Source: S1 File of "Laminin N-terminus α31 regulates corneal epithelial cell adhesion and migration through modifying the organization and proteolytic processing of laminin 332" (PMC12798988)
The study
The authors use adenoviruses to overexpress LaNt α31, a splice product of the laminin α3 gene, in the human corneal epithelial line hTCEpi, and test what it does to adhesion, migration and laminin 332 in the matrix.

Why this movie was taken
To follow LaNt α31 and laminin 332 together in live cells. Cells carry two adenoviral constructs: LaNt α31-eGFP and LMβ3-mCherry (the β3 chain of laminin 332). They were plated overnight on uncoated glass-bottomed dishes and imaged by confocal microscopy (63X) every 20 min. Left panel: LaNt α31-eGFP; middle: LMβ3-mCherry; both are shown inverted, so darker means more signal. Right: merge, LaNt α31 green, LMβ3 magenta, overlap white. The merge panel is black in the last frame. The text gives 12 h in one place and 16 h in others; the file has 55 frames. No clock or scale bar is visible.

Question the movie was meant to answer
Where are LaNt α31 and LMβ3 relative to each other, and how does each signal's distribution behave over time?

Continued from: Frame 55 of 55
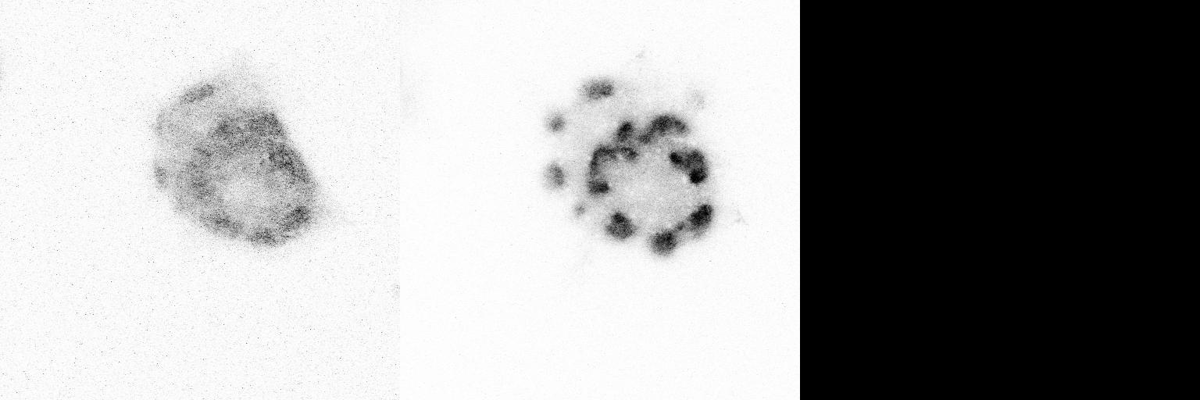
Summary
This corneal epithelial cell works over a largely fixed laminin 332 footprint, an inner arc and clusters within a ring of outer patches, probably its own deposits from overnight plating. At 20 min per frame, 55 frames span 18 h, longer than the stated 12 or 16 h. From 0 to 80 min the cell reshapes and uncovers LMβ3 patches that keep their positions, as expected of anchored matrix. Until about 6 h it swings its lamella around the footprint, and LaNt α31 spots form over some re-covered outer patches and fade when uncovered. LaNt matches the inner arc increasingly closely until about 8 h, then holds that match with fluctuations. Its overall signal meanwhile falls by more than half by 10 h, while LMβ3 barely dims, and later partly recovers. By 14 h 40 min LaNt has marked three outer patches at once. At 18 h spots lie over outer and lower patches. The cell never leaves its laminin, and LMβ3 slowly accumulates outside one upper corner. LaNt probably gathers reversibly where the cell's underside contacts matrix, although secretory pools, close adhesion and focus could contribute.

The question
The movie answers partly. The two signals overlap over the inner arc and clusters, and intermittently over outer patches. LMβ3 patches hold position for 18 h, with a faint mobile pool in cell extensions. LaNt α31 mostly moves with the cell, with changing concentrations over laminin. Frames 1 and 5 show patches outside the cell poor in LaNt; frame 19 shows local enrichment within a pale lamella; frame 38 shows LaNt following the inner arc and a hooked LMβ3 streak while an exposed patch lacks it; frame 55 shows renewed spots, without a merge. Uncovered laminin does show a trace in the LaNt channel, roughly a tenth of its LMβ3 level. That trace scales with LMβ3 and does not fall as LaNt dims, so it may be bleed-through; a small retained LaNt pool cannot be excluded. Overlap does not show binding, 20 min sampling cannot measure exchange, and this is one cell without a GFP-only control.

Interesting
First, LaNt enrichment usually needs cell cover, yet cover alone is insufficient (frames 19, 38, 51). Receptor engagement or close adhesion may be required. I am fairly confident of the pattern, not the cause. TIRF with an integrin or paxillin marker, a GFP-only control, and FRAP over covered patches would test it.

Second, the cell protrudes repeatedly but its centre wanders by only about a fifth of its diameter, and new deposition is slow: LMβ3 outside one upper corner rises about fivefold from a very low level (frames 4, 34, 55). Deposited laminin 332 matrix can suppress keratinocyte migration (PMC3341393), and altered LaNt levels have been linked to slower migration and, on overexpression, tight laminin 332 clusters beneath cells (PMC9328196), so either could hold it here. Confidence in the confinement is high for this cell, low for the cause. Tracking many cells with LMβ3 alone or with LaNt, and blocking α3β1 or α6β4 integrin, would separate these.

Third, compartments poor in LaNt repeatedly crowd extending margins early on, and are less obvious later (frames 1, 5, 38). They could be macropinosomes, vacuoles or a response to viral overexpression. Confidence is moderate that they follow protrusion, low on identity. Dextran uptake, LAMP1 and ER markers, and control virus would help.

